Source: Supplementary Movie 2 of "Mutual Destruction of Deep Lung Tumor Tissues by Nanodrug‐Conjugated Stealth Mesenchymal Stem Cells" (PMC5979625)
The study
The authors attach a nanodrug, doxorubicin (DOX) on carbon nanotubes, to the surface of human bone marrow mesenchymal stem cells (MSCs) through an anti-CD90 antibody, and test these cells as carriers of the drug to lung tumours.

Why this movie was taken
It follows living human lung cancer cells (H1975, green) cultured together with nanodrug-conjugated MSCs (red). The dyes are not stated for this movie; elsewhere in the paper the DOX nanodrug is shown in red, so red may be drug fluorescence rather than a whole-cell label. Single panel, confocal quantitative image cytometer (CQ1), 73 frames. The printed clock runs from 1 min 45 s to 1 day 11 h 32 min, so about 30 min per frame on average. The methods mention 2 h of preincubation. Scale bar 25 µm.

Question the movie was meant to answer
When the two cell types share a dish, how do the shape, number and fluorescence of the green and the red cells behave over about 36 h, and does anything change, when and where?

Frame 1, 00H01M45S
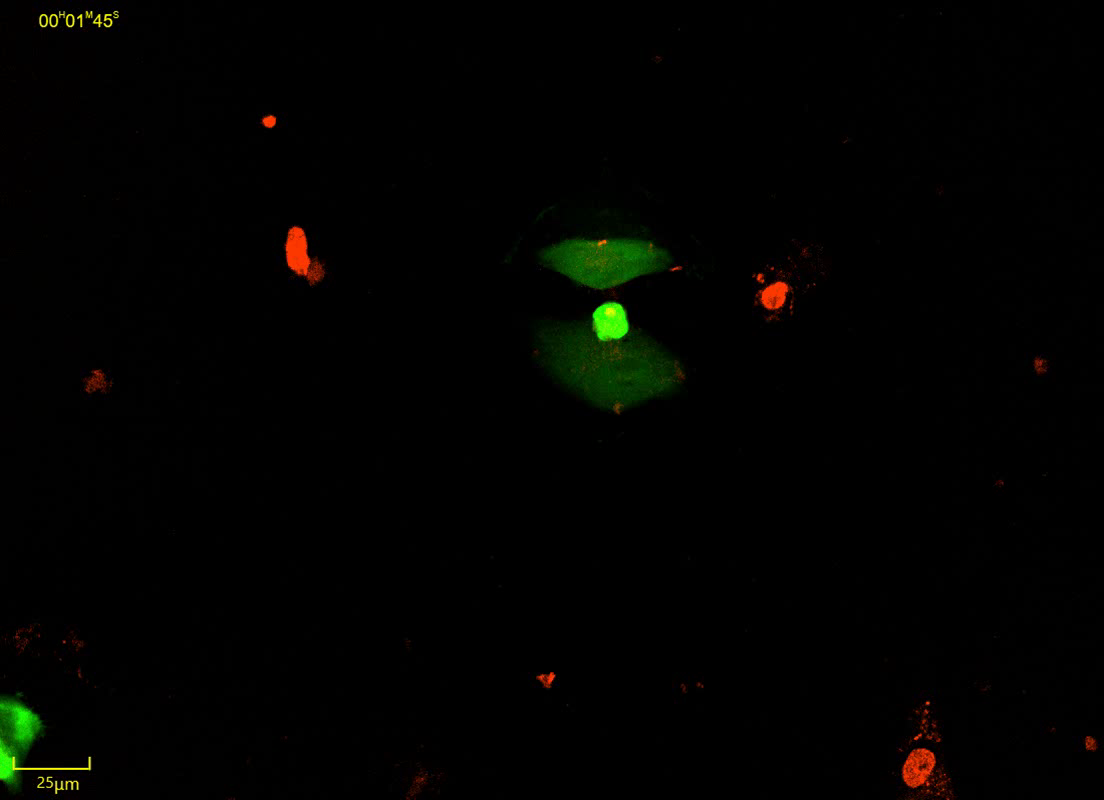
Two human cell types share this dish: H1975 lung cancer cells, identified by their own label, and bone marrow MSCs carrying doxorubicin on carbon nanotubes, tethered to surface CD90. MSCs are motile stromal cells that can home to tumours, hence their use as carriers. Doxorubicin intercalates into DNA and poisons topoisomerase II, so freed drug typically acts in the nucleus over hours to days. The experiment asks whether the carriers keep, release or pass on their load, and which cells suffer.

At the start, two tumour cells are flat and well spread, about 40 µm across, which argues for firm adhesion. A compact, much brighter cell of about 12 µm sits against the lower one; it could be mitotic, poorly attached or dying, and one frame cannot decide. Another tumour cell lies at the field's edge.

In the MSCs, the signal fills oval, nucleus-sized bodies, one with darker nucleolus-like patches, surrounded by puncta. This fits doxorubicin in nuclei and endosomes better than a purely surface coat, so some drug has probably already entered the carriers, perhaps during preincubation. Small specks with the same signal also lie on the tumour cells, possibly shed nanodrug or debris; transfer into them is not shown.

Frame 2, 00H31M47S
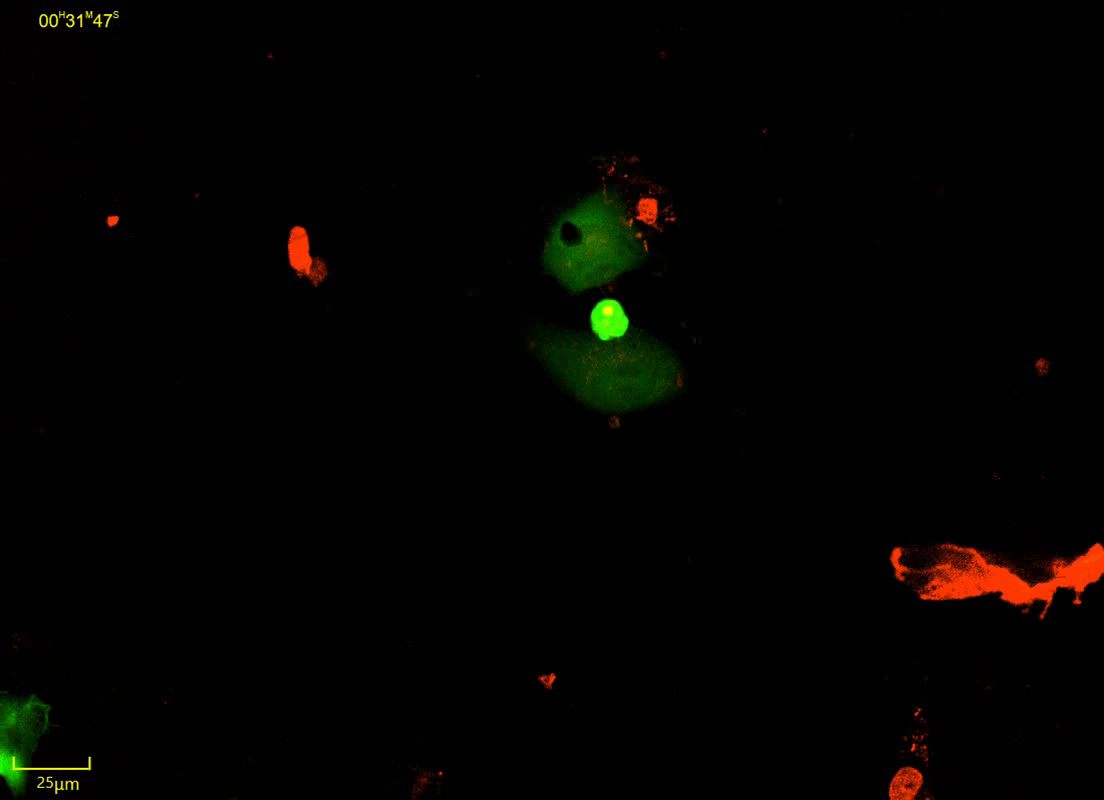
The carriers are redistributing, and one now appears to touch a tumour cell. A drug-bright body with trailing puncta lies against the upper H1975 cell, while the MSC that sat to its right is gone from its place. If this is the same cell, it covered about 50 µm in 30 min, fast for adherent MSC crawling, so drifting or a different cell remains possible.

The upper tumour cell has drawn in its pointed ends and become more compact, with a label-free hole about 7 µm wide, probably a vacuole. Contact could have prompted this, but so could ordinary motility, and drug action this quickly is unproven. The lower tumour cell and its compact neighbour barely change.

A sheet over 65 µm long with thin projections has also arrived at the field's edge. Its signal fills the body instead of marking a nucleus, suggesting a heavily loaded MSC, although a detached or folded cell sheet could look similar. The elongated MSC on the far left stays put, so motility differs among carriers.

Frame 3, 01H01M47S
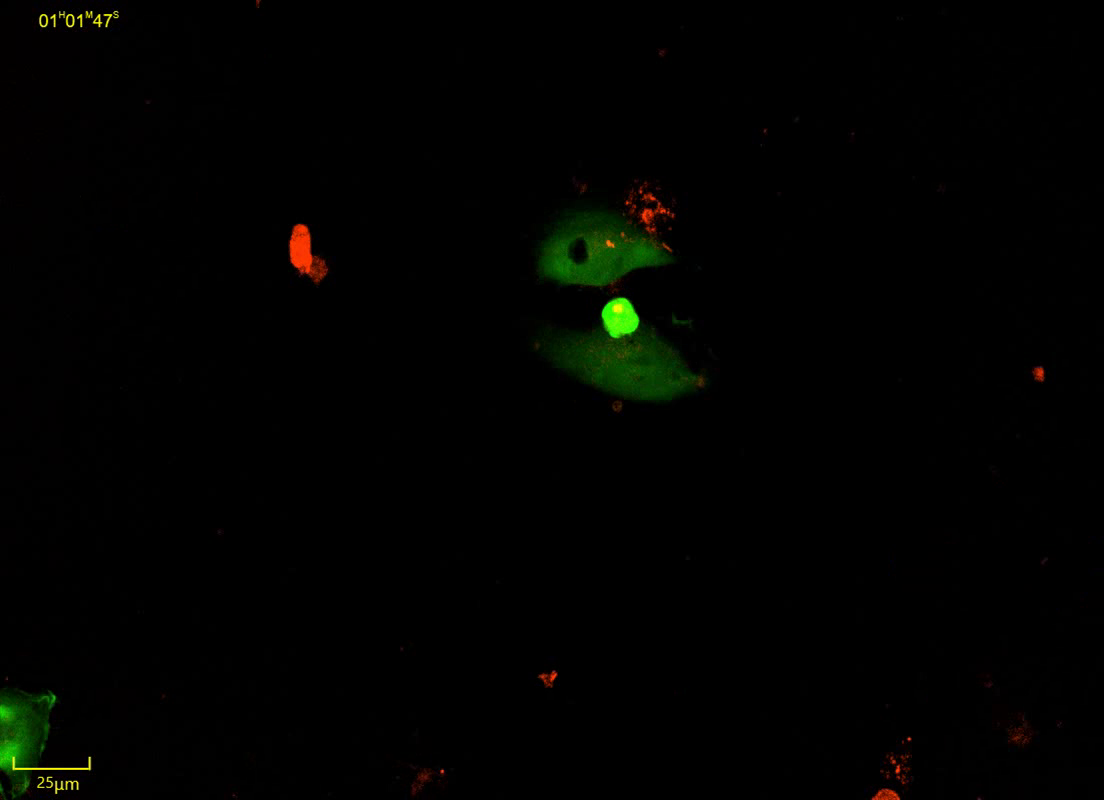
The tumour cells are still spreading and reshaping beside the carriers, with no sign yet of drug injury. The upper H1975 cell, compact half an hour ago, now stretches to about 43 µm with a pointed end beneath the MSC material, and the lower one also extends a tip. This reversibility fits ordinary protrusion and retraction, and weakens the idea that contact made the upper cell shrink. Its vacuole-like hole persists.

The drug-bright body touching that cell has become a loose cluster of puncta. The MSC may have shifted its nucleus out of the focal plane, leaving drug-loaded vesicles in view, or may be fragmenting. Bright specks now overlie the tumour cell; they could be transferred nanodrug, but uptake is unproven, since they may sit on its surface.

The large sheet has vanished without trace, so my heavily loaded MSC reading was probably wrong: drifting, detached material fits better. The lower-right MSC moves out of the field at a plausible crawling pace, its puncta following.

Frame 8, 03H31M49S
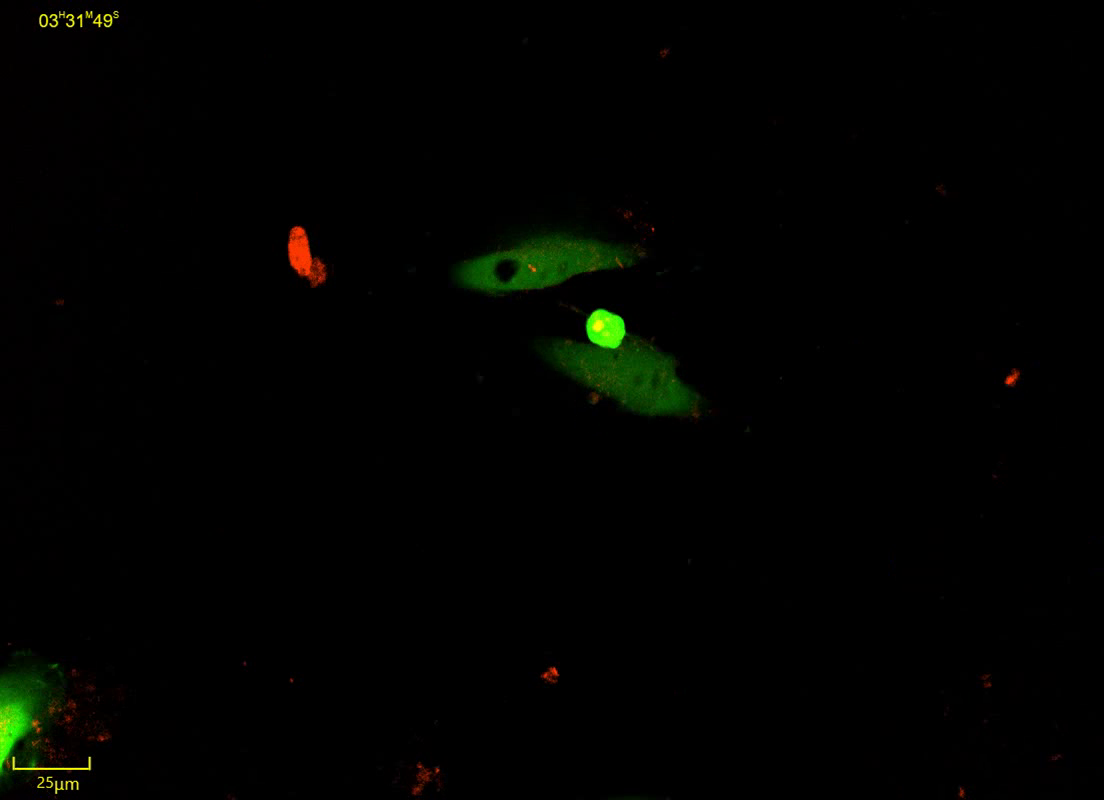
The upper H1975 cell has polarised and is crawling away from the drug-laden cluster, behaviour of a healthy, motile cell. Its front and vacuole advanced about 25 µm in 2.5 h, while its tapering rear still reaches the remaining puncta, stretching it to about 60 µm. Ordinary migration explains this as well as avoidance of the carrier.

That cluster thinned mostly within the first hour. The MSC may have moved or left the focal plane, or the nanodrug may have dispersed. A bright speck appears to travel with the tumour cell, suggesting attachment or endocytosis, but no nucleus fills with drug signal.

Another group of puncta reached the corner tumour cell by 01H31 and remains against it, some overlapping, so probably a second carrier contact.

The compact cell has stayed round for 3.5 h without dividing, making normal mitosis unlikely; its persistent drug-positive spot fits a poorly attached or dying cell. The elongated MSC barely moves, so its viability is uncertain.

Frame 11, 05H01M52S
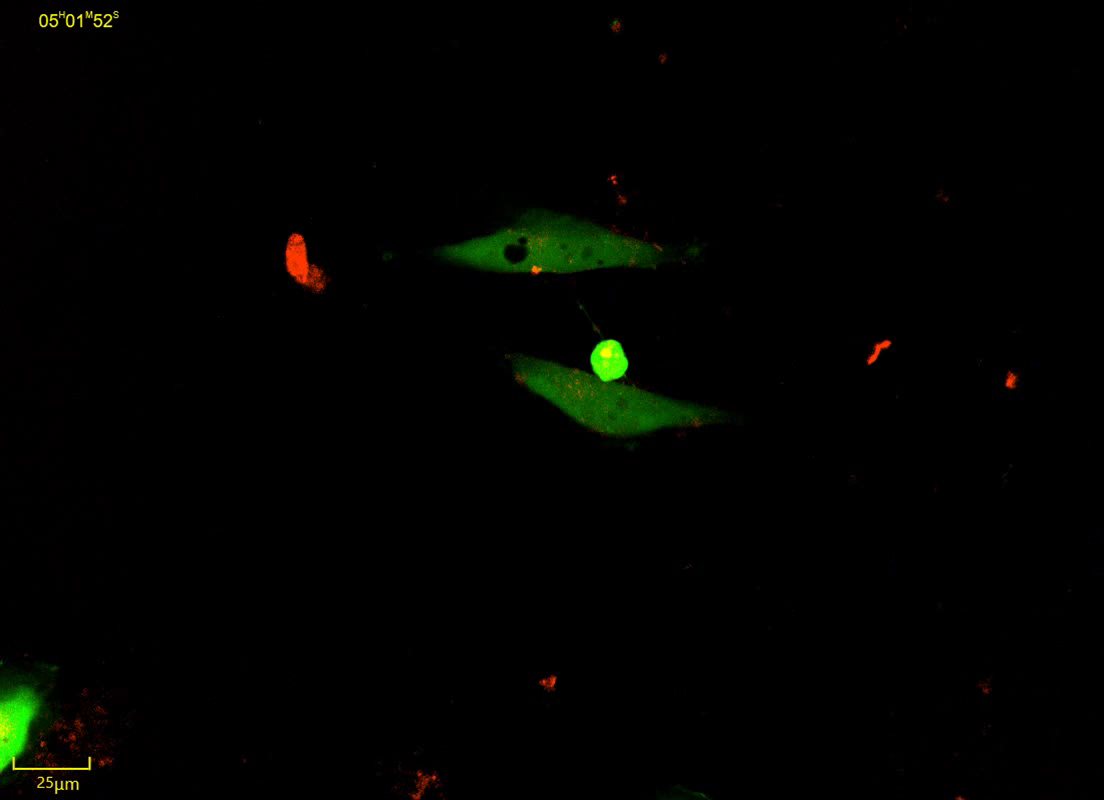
Both central H1975 cells are stretching into bipolar spindles, so adhesion and cytoskeletal pulling still work beside the carriers. The upper cell's net advance has stalled: its vacuole hardly moves while both ends lengthen, giving about 75-85 µm including the faint tip. Its rear extends back past the carrier puncta, which weakens avoidance as the reason for its earlier migration. A smaller hole now adjoins the large one, probably a second vacuole; a drug effect is unproven.

The lower cell narrows and lengthens to about 70 µm, mostly in the last half hour. The rounded cell shifts about 11 µm with its margin, probably stuck to it, while its thread lengthens like a retraction fibre.

A drug-positive clump at the lower cell's edge appears to travel about 25 µm to its advancing tip over 1.5 h, fitting surface attachment or endocytosis. No tumour nucleus fills with drug signal, and the elongated MSC keeps its load almost motionless.

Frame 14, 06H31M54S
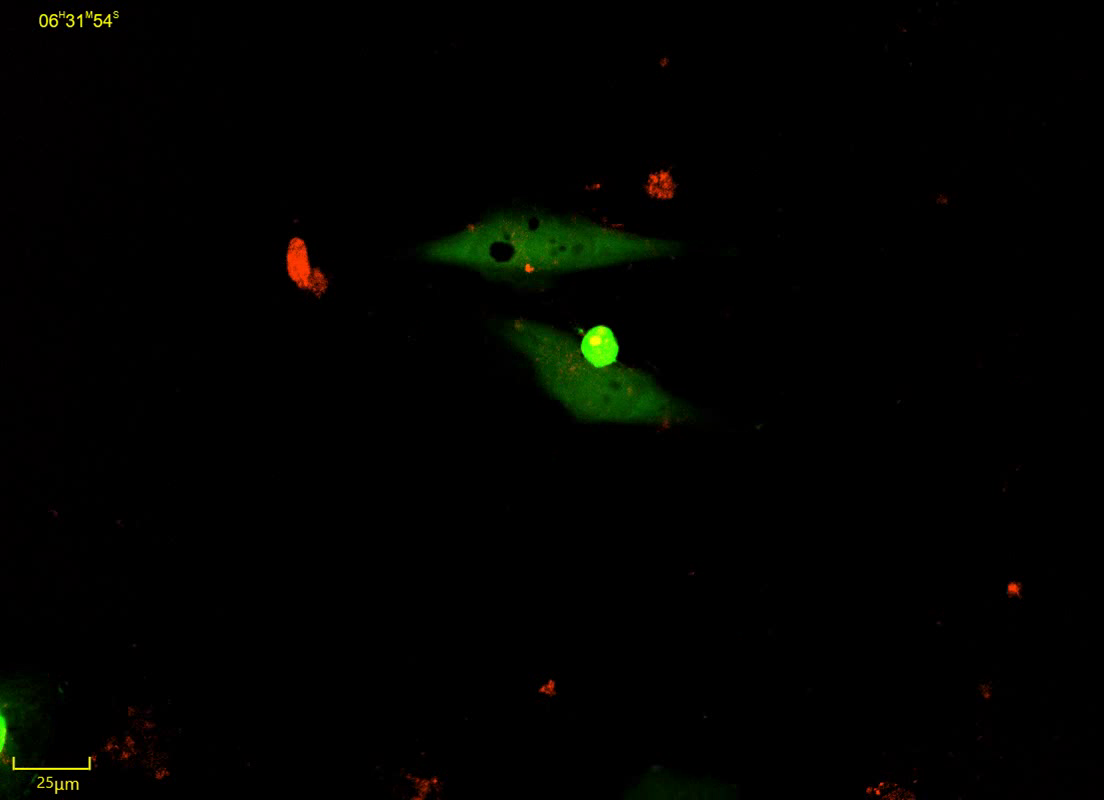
The H1975 cells keep remodelling without drug injury, while the carrier contact in the corner breaks up. The drug puncta there moved about 15 µm off the tumour cell in the first half hour, and its body then withdrew toward the field's edge, so that contact left no lasting bond. They were almost invisible at 06H01 and then returned, probably a focus change, so fading puncta need not mean drug release.

In the upper cell, the small vacuole parts from the large one between 05H31 and 06H01, ending about 13 µm away; they are separate compartments, presumably shifted by cytoplasmic flow or motor transport. A vacuole-like hole also opens in the lower cell at 06H01 and is gone by 06H31. It may have shrunk, fused with the surface or left the focal plane; a hole this short-lived is no sign of lasting injury.

The lower cell swings one tip about 12 µm toward its neighbour and draws in the other. The drug clump rides along about 17 µm, supporting attachment or uptake. The rounded cell moves with it as its thread shortens, and still does not divide.

A granular, drug-positive cluster about 9 µm wide appears abruptly beside the upper cell and stays; it may be a settled MSC fragment or nanodrug aggregate.

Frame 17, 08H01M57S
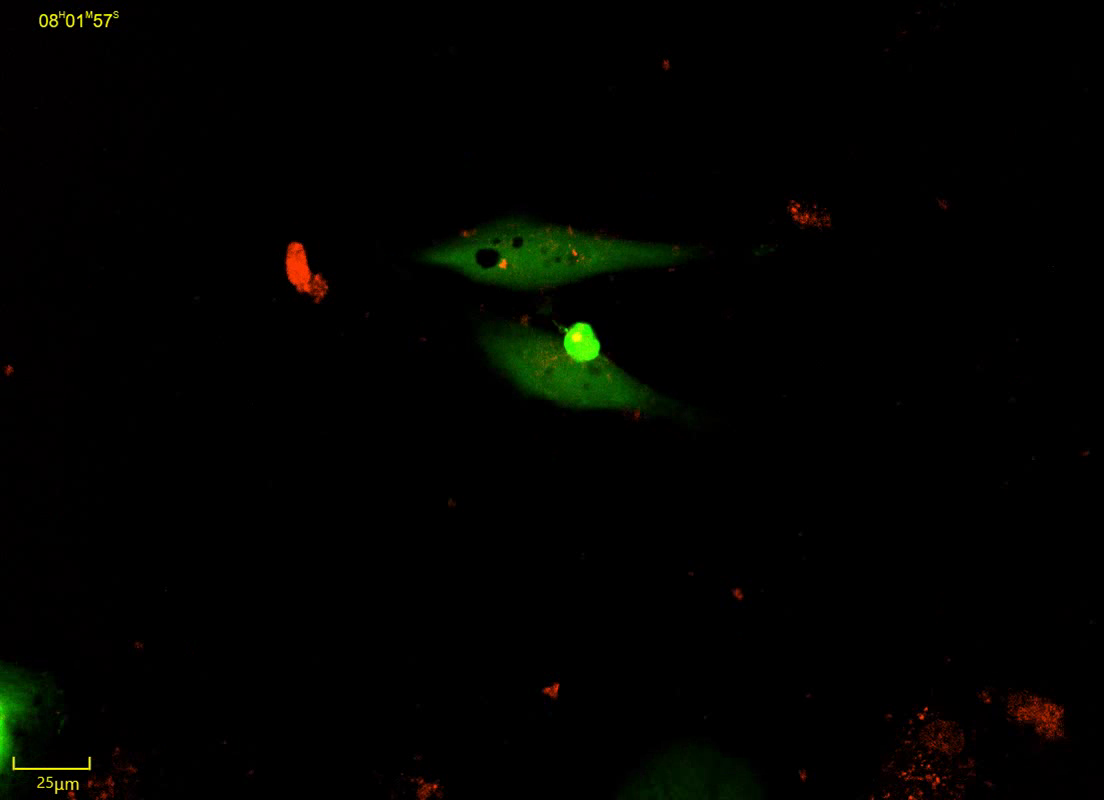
A carrier MSC crawls into the lower-right of the field, possibly the one that left there earlier. Its dim nucleus, about 14 µm wide, advances about 16 µm by 07H31 and then slows, with drug puncta around it, which again suggests an internalised load. The elongated MSC still stays put.

In the upper H1975 cell, the bright drug speck moves in from the margin toward the large vacuole, its distance falling from about 10 to 6 µm, mostly between 07H01 and 07H31. Endosomal transport would explain this, though surface flow could too. Smaller dark spots nearby may be nucleoli, yet no nucleus fills with drug.

The lower cell's body slides roughly 8 µm toward its tip while the tip clump barely moves. The rounded neighbour travels along, its thread lengthening again, still undivided.

The granular cluster I said stays had gone by 07H01. A similar one appears 50 µm away at 08H01, so loose drifting material is likelier than a settled fragment.

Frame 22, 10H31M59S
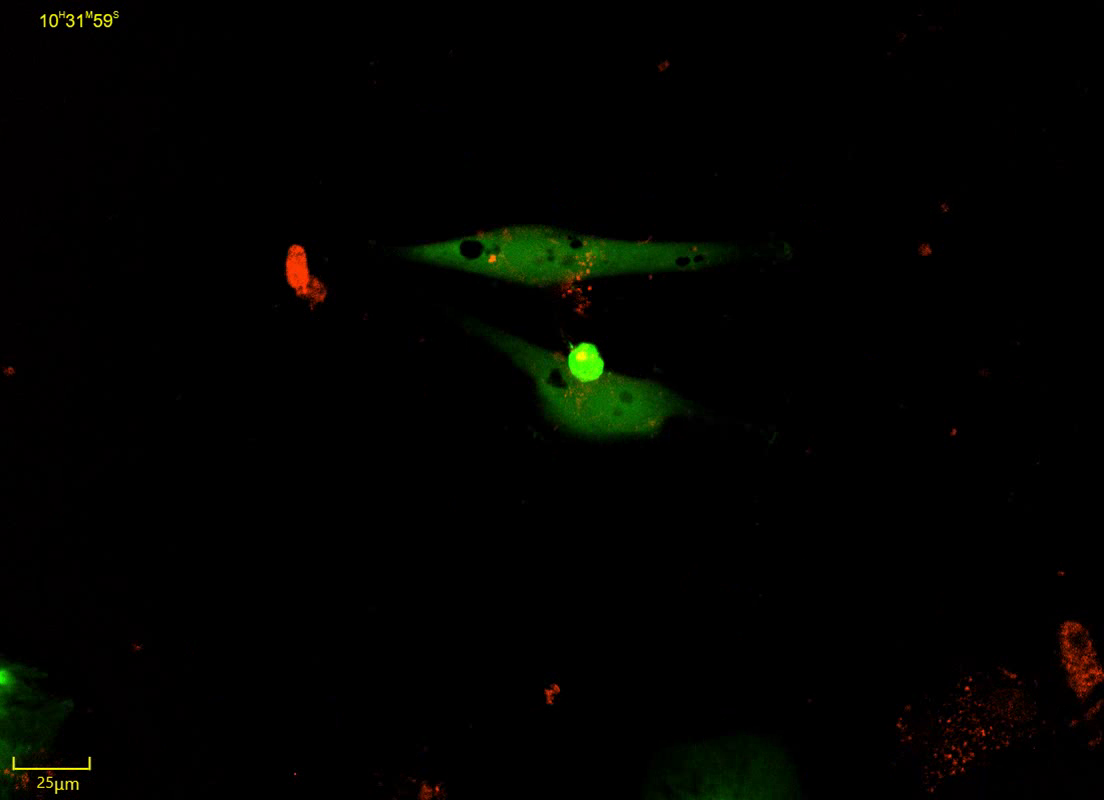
Drug-loaded material lands on the upper H1975 cell again and crosses its body, while both tumour cells stay adherent and motile. At 09H01 an oval, rimmed, nucleus-like body about 12 µm long appears at the cell's upper margin, absent half an hour earlier. It breaks into puncta, which shift about 24 µm to the opposite side, mostly after 10H01. A carrier crawling over or under the cell could do this, but its abrupt arrival suits a settling cell or fragment better. The sequence repeats the first contact; transfer of drug is still unproven.

Vacuole-like holes form in the upper cell's long process and, by 09H31, again in the lower cell, this time persisting. Stress or macropinocytosis could cause them, but since the first hole was present by 00H31, drug action need not. The lower cell bulges forward with a thinning rear, and the rounded cell follows, undivided.

The lower-right carrier advances roughly 25 µm, and a nucleus-like drug signal takes shape at the field's edge beside it. No tumour nucleus fills with drug signal.

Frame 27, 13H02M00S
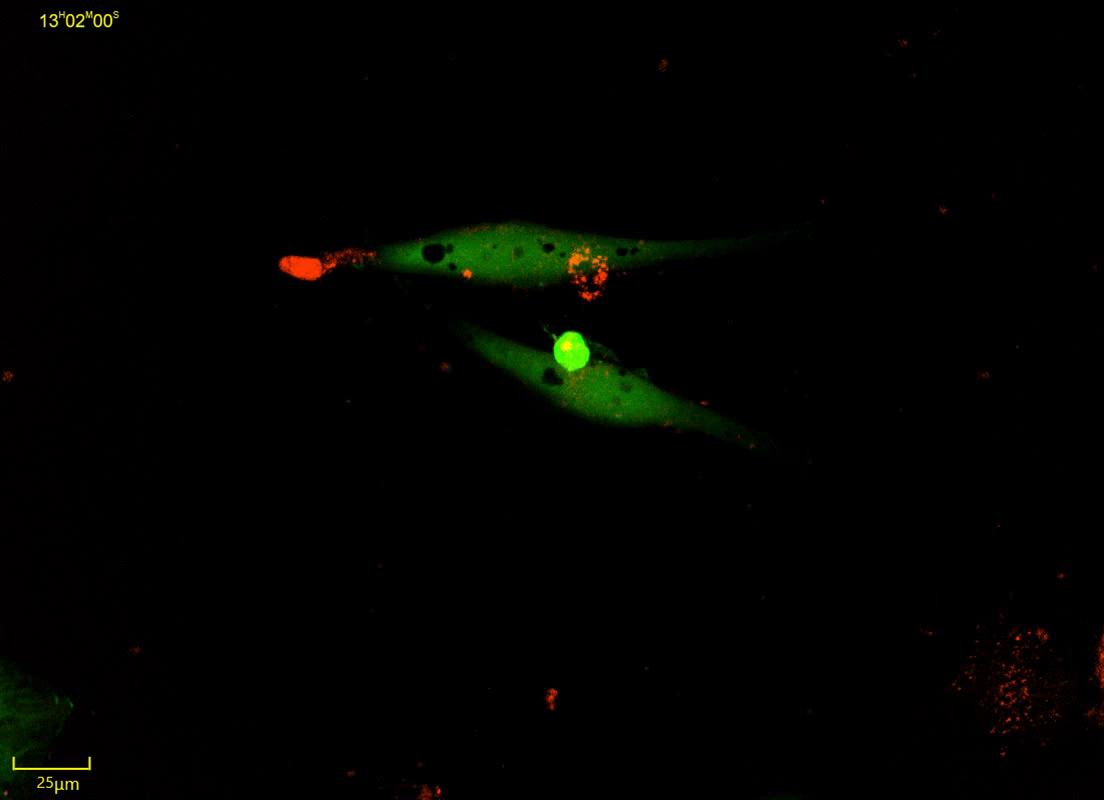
The long-static elongated MSC finally acts like a living carrier. After about 12 h almost motionless, it swings its drug-filled nucleus toward the upper H1975 cell by 12H32 and, half an hour later, sends a puncta-rich process about 16 µm to that cell's tip. The tumour cell closes part of the gap, its large vacuole advancing about 12 µm. Active protrusion with vesicle transport along microtubules is likely, though a pull from the tumour cell's faint tip is possible; attraction is unproven.

At the second contact, an oval drug-positive body resembling a nucleus reappears at 11H02 within the upper cell's outline, trailed by puncta. The tumour label shines through it undimmed, so it lies over or under the cell instead of inside it, as a carrier crawling across would. The puncta string out by 11H31, then regroup by 12H32 into a cluster with dark gaps, half over the tumour cell. Both steps favour a living carrier over the settling fragment I preferred, although aggregation, or uptake of the puncta by the tumour cell, could look similar.

The upper cell ruffles briefly, the lower one stretches back into a spindle, and the rounded cell remains undivided. No tumour nucleus fills with drug signal.

